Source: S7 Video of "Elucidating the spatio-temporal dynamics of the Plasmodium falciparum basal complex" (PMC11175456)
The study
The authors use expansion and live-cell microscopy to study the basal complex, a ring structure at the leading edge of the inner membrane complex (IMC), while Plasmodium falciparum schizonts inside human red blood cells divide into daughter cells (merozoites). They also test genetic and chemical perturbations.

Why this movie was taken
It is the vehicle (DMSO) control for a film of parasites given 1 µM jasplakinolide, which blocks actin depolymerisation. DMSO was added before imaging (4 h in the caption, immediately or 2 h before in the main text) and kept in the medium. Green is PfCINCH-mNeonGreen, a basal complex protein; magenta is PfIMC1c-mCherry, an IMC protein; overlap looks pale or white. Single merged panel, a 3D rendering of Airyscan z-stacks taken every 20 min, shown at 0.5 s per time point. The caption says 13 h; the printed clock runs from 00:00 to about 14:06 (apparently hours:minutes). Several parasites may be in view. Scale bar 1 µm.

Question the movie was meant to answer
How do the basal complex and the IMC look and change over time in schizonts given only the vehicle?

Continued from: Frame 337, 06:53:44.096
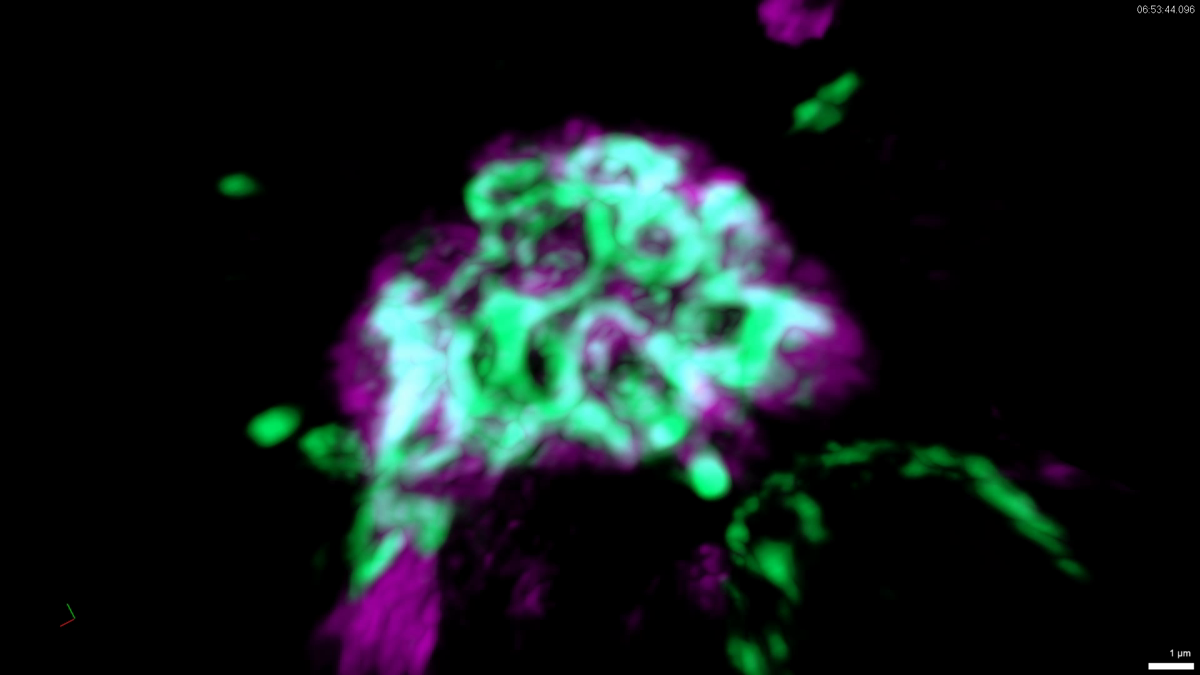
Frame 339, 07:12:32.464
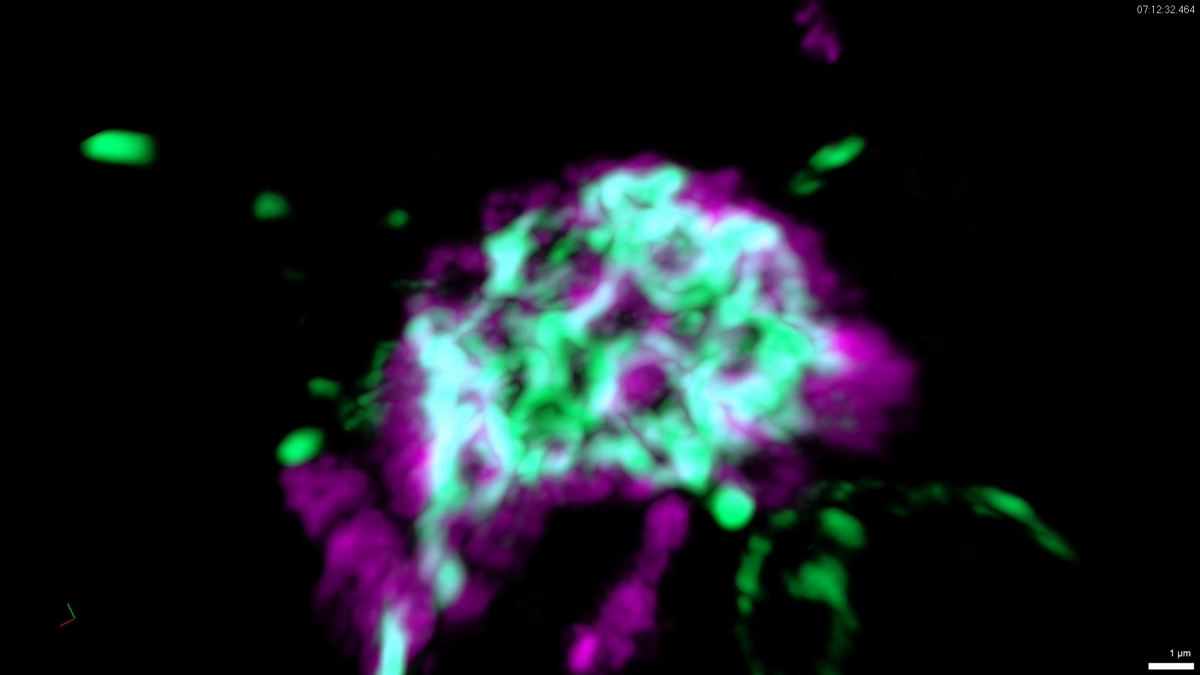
The schizont's daughters probably continue to extend their IMCs outward from basal complexes that are still mostly open. IMC1c now lies beyond CINCH at an upper edge where a CINCH hoop was outermost before, and its border there is scalloped into bumps about 1 µm wide, perhaps the apical ends of individual daughters. One CINCH hoop also frames a round IMC1c patch, as expected if a daughter is seen end-on with its IMC behind the ring.

CINCH overlaps IMC1c more widely, and some openings in the middle have narrowed while walls look thicker and less distinct. This could be early closure, but another ring near the top keeps its opening, and the schizont shifted while the viewpoint stayed fixed, so tilting or crowding remains plausible. Coordinated contraction is still not established.

The neighbouring parasite's beaded CINCH loop has rearranged into separate patches and strands, still with little IMC1c; it shows no clear progress.

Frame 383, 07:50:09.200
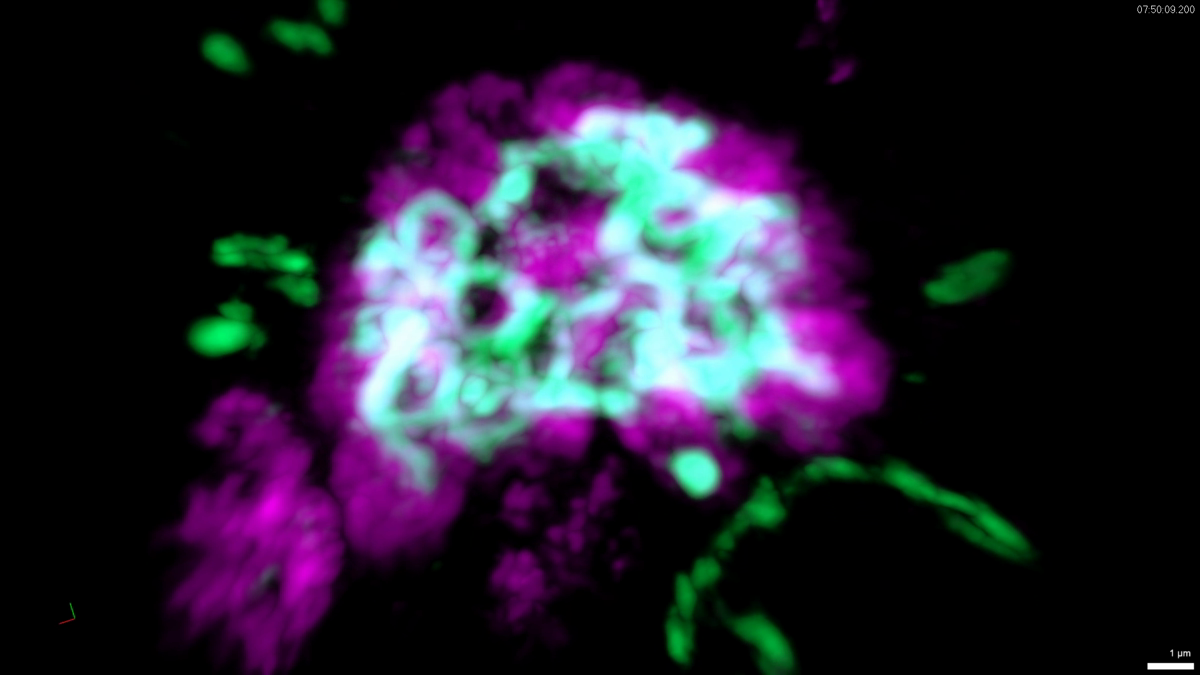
The schizont's daughters probably keep extending their IMCs outward while most basal complexes stay open. The IMC1c fringe deepens over both time points to roughly 1–1.5 µm beyond CINCH along the upper flank, and its lobed border persists. That is the layout expected if apical ends face outward, but the view tilted slightly and the schizont moved, so part of the deepening may be geometric.

CINCH hoops now differ in size: one encloses IMC1c at about 1.5 µm, one with a dark centre is nearer 1 µm, and a tiny loop sits at the lower edge. Closure may be starting unevenly, but earlier crowding could have hidden small rings, and wide ones remain. I should soften my end-on reading of the round IMC1c patch, because tilt alone displaced it within its hoop; it lies at another depth and may belong elsewhere.

The neighbouring parasite's CINCH now forms a more continuous chain of flattened loops, still without IMC1c, supporting an earlier stage or weak expression.

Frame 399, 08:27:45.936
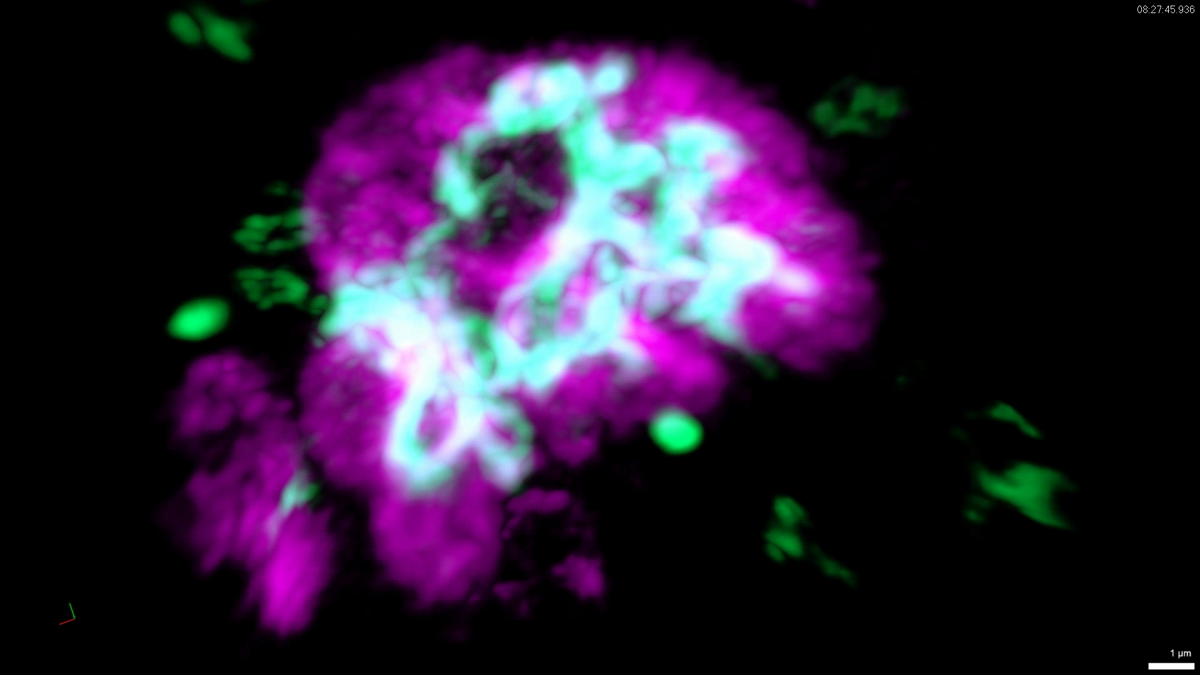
The daughters appear to be elongating, with their IMCs reaching outward while their basal complexes move deeper into the schizont. Over both time points, and with the viewpoint fixed, the IMC1c fringe widens from about 1–1.5 µm to 2–2.5 µm along the upper flank, and CINCH withdraws into an inner network. One lower CINCH hoop, about 1.5 µm across, sits at the inner end of a rounded IMC1c lobe, the expected layout for a daughter seen from the side. The schizont itself may have turned, so the full gain need not be growth.

Contraction remains unproven: CINCH openings look narrower and merged, but several stay hollow. The central opening, over 2 µm wide, is probably a gap bordered by several rings, perhaps the residual cytoplasm they face.

The neighbour's CINCH chain vanished within one interval, and scattered patches appeared later, so it probably moved or turned. The bright CINCH focus now lies clear of the IMC1c fringe, so it is unlikely to be a closed ring of this schizont.

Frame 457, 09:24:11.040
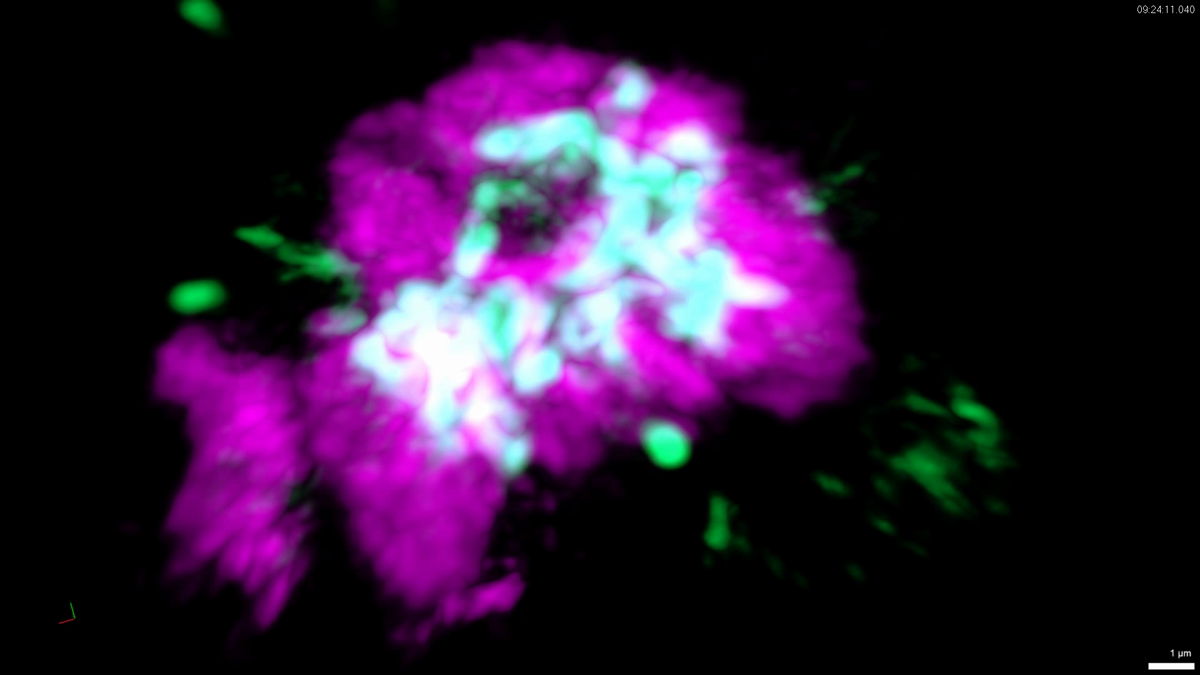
The basal complexes are probably starting to draw in. With the viewpoint and magnification almost fixed, the area occupied by CINCH falls by nearly a fifth over this hour while its brightness holds steady, so dimming does not explain the loss. The broad CINCH network resolves into shorter bars and compact loops, many about 1 µm or less, and the hoop at the inner end of the lower IMC1c lobe narrows from about 1.5 µm before being lost in a dense clump. This is a sustained trend toward smaller or more tightly gathered rings; tilt and saturated overlap could still hide openings in that clump, and not all rings have closed.

IMC1c remains strong outside the CINCH, and its outer border becomes more deeply notched, perhaps as daughters grow more distinct. The lower lobe is about 3 µm wide, too broad for a typical merozoite, so I should correct my single-daughter reading: it probably contains several overlapping daughters. The central gap persists, bordered by separate CINCH bars, still consistent with daughters arranged around residual cytoplasm.

The IMC1c body alongside fades, then returns larger within one interval, so movement explains it better than synthesis.

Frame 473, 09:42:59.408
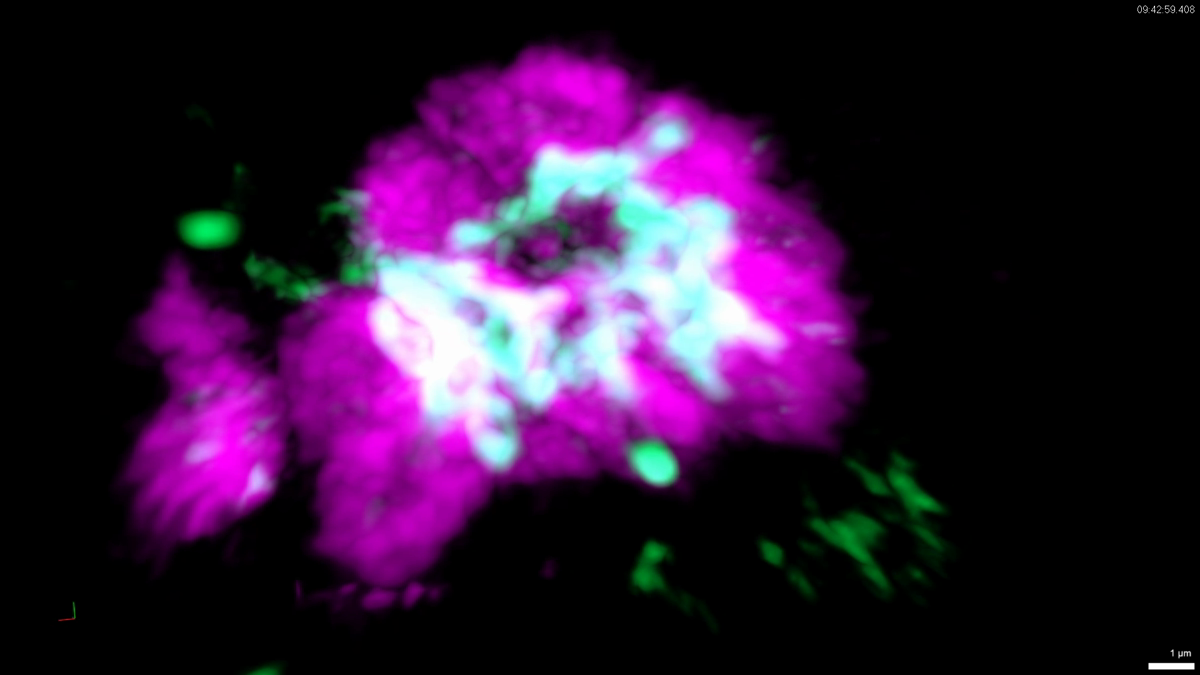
The basal complexes are drawing in but are still partly open. The CINCH-covered area is smaller again, by about a tenth, although the viewpoint tilts and could account for some of this. The dense CINCH clump at the inner end of the lower IMC1c lobe now resolves into a band holding at least two small loops, with openings about 0.6–1.2 µm across and IMC1c overlapping them. Contracted rings would not be expected to reopen in 19 minutes, so overlapping or tilted rings probably only made that clump look closed. The loops look narrower than the earlier 1.5–2 µm hoops, so slow, uneven narrowing fits best.

The daughters keep the same layout, with IMC1c outside and CINCH facing the central gap. Clefts in the upper IMC1c fringe separate broad lobes, perhaps groups of daughters. The central gap looks flatter and the lower lobe shorter, but neither shows shrinkage because of the tilt. The neighbouring IMC1c body again changes shape abruptly and gains CINCH-overlapping patches, possibly by chance.

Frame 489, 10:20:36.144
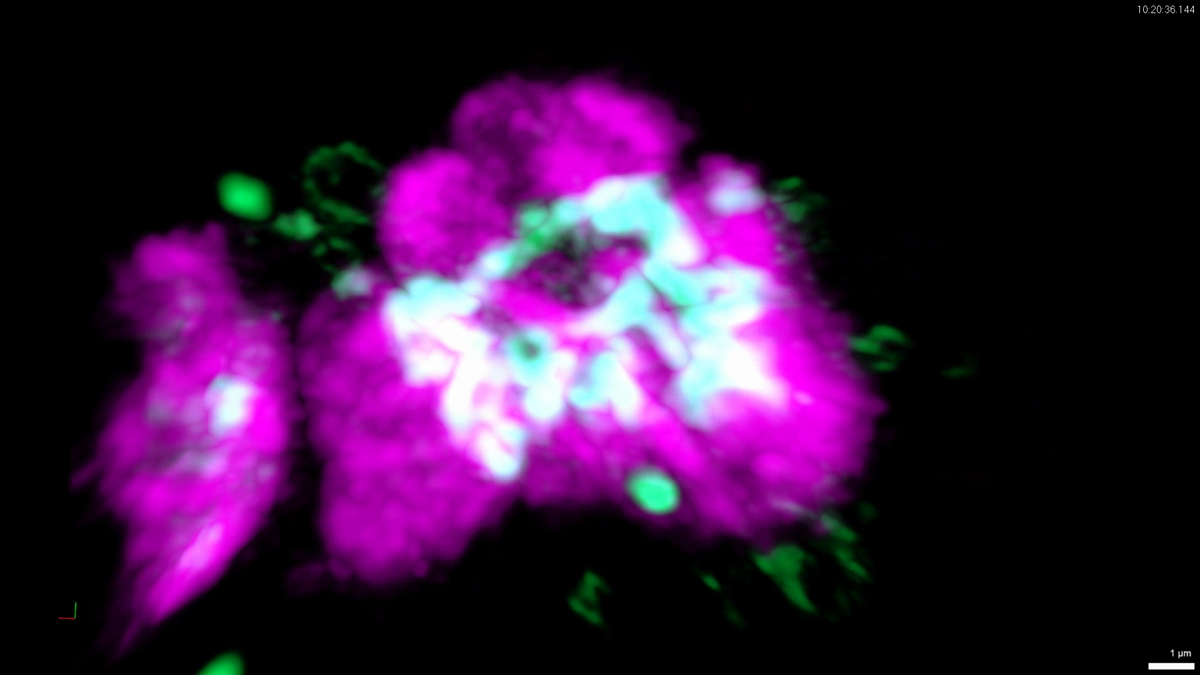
The schizont's daughters look more distinct, and at least one basal complex is now narrow, though coordinated contraction is still unproven. With the viewpoint nearly fixed, clefts in the outer IMC1c fringe deepen over both time points, until a small lobe with a CINCH patch stands apart from the upper fringe. Membrane probably continues to separate neighbouring groups of daughters, although a slight turn could also open the clefts. Below the central gap, one CINCH loop can be recognised at both new time points, about 1–1.2 µm across with an opening near 0.5 µm. That is narrower than the early 1.5–2 µm hoops, but its change between time points is too small to measure closure. The central gap persists.

The neighbouring IMC1c body briefly showed a slender lobe with a CINCH bar at one end, the layout expected of a daughter seen from the side. It may therefore be another segmenting parasite, which weakens my earlier debris reading. Its abrupt enlargement and streaks suggest movement during the scan.

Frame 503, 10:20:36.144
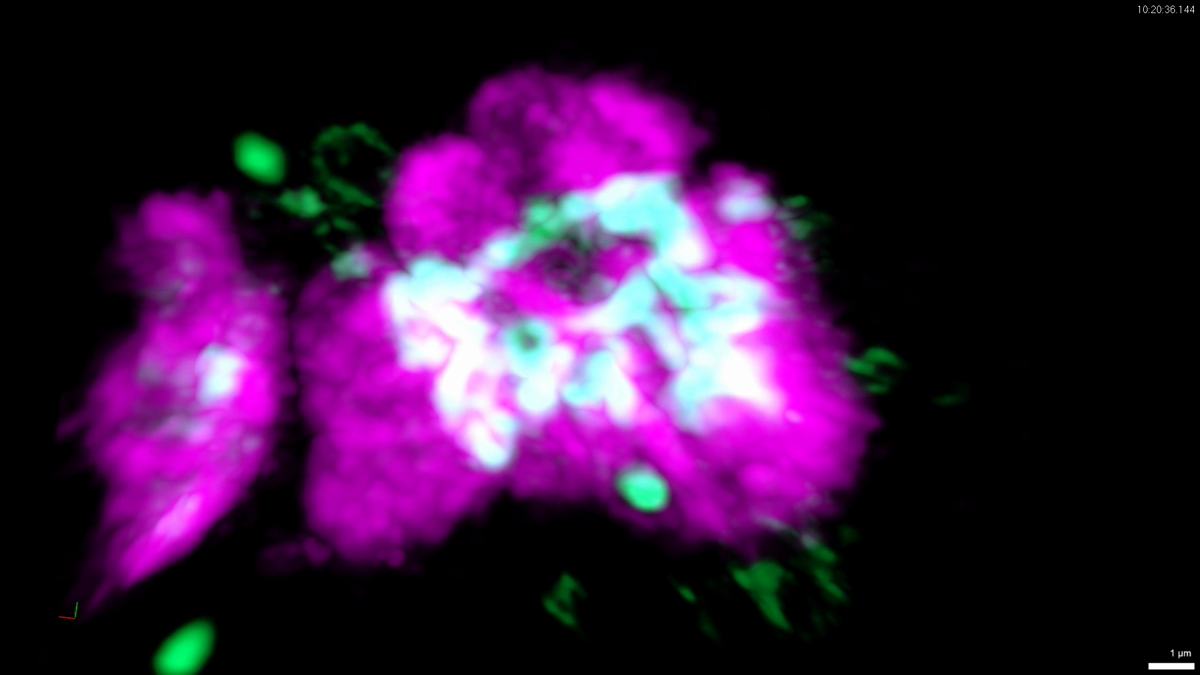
The parasites have not advanced here: the clock stays at 10:20:36 while the view of one recorded volume turns, so nothing in this interval can count as contraction, IMC growth or daughter separation. The narrow CINCH loop below the central gap keeps its small opening, the clefts between IMC1c lobes remain, and the small lobe with its CINCH patch still stands apart. These features therefore do not depend on one exact viewing angle. The turn is only slight and mostly in the plane of view, though, so it cannot separate overlapping rings or show whether dense CINCH hides open ones.

In the neighbouring IMC1c body, the CINCH patches keep their places as the view turns, and a dark gap still separates it from the schizont. That fits a separate segmenting parasite with its own basal complexes, but so small a turn is a weak test against chance overlap.

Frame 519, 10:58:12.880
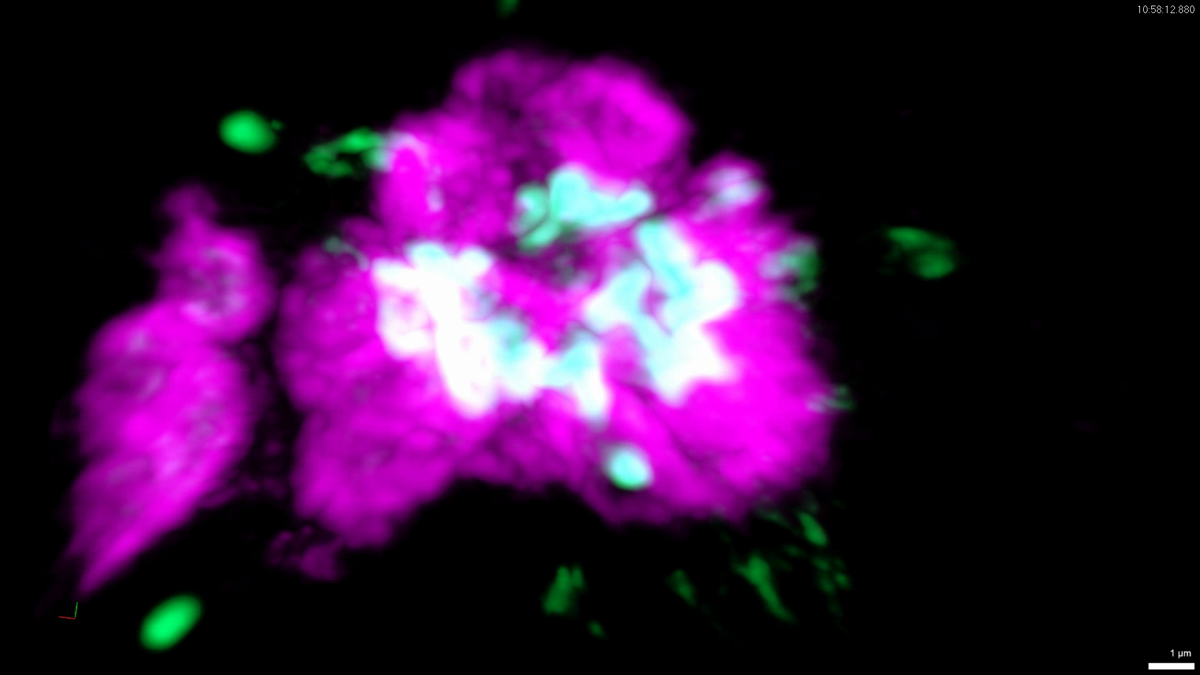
The daughters keep their radial layout, with IMC1c outward and CINCH facing the central gap, and their CINCH gathers further: it now covers about 15 percent less area than two time points ago while staying as bright. Individual closures still cannot be followed. Midway through, CINCH forms a smooth arc over a gap about 2 µm wide. By the next time point, that arc has become a lobed clump, separated from CINCH masses on either flank, and the gap is narrower. So rapid a change suggests that several rings, seen edge-on, merged into one outline and then shifted. The small loop below the gap no longer shows a clear opening. It could have contracted, but tilt or saturated overlap could also hide the hole.

The upper IMC1c lobes now have dimmer centres and brighter rims, as expected if the IMC wraps daughters like a shell.

The neighbouring body lost most of its CINCH patches and now shows a rounded lobe set off from the rest. This weakens my case for basal complexes there; movement during the scan probably contributes to its changing shape.

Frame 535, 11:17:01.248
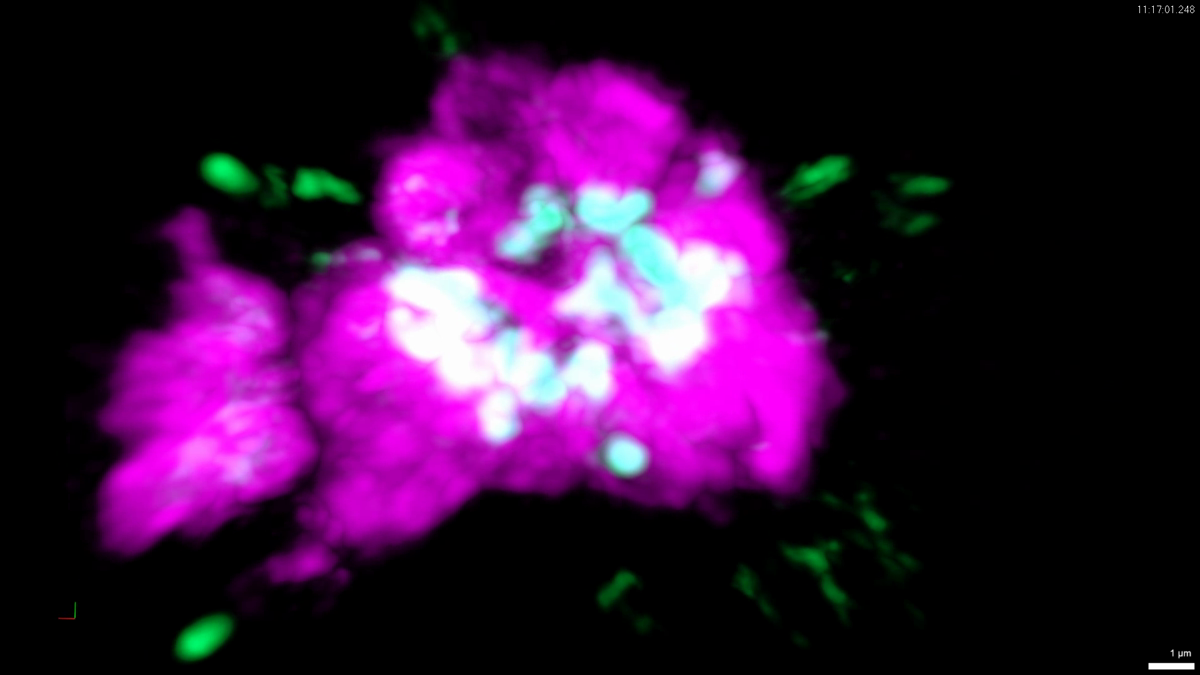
The basal complexes look more compact and separate, which adds to the evidence for contraction without settling it. In one 19-minute step CINCH covers about a tenth less area, the lobed clump above the central gap resolves into distinct bars, and below the gap CINCH forms several solid patches about 1 µm across where it was more continuous. None of these patches shows a clear opening, unlike the hollow 1.5–2 µm hoops of earlier hours. Narrowed rings at the bases of separate daughters would look like this, but edge-on rings would also appear as bars, and saturation could fill small holes. The round CINCH focus near the lower edge, the one already set apart from this schizont's rings, keeps nearly the same size and merely overlaps IMC1c here, so it says nothing about closure.

IMC1c still surrounds the CINCH. One upper-flank lobe becomes rounder and more distinct, but another loses its dim centre, weakening my shell reading. The small lobe that had stood apart lies closer to the schizont again, so its separation was probably partly a matter of orientation. The neighbouring body changes shape and nearly touches the schizont, more likely by moving than growing.

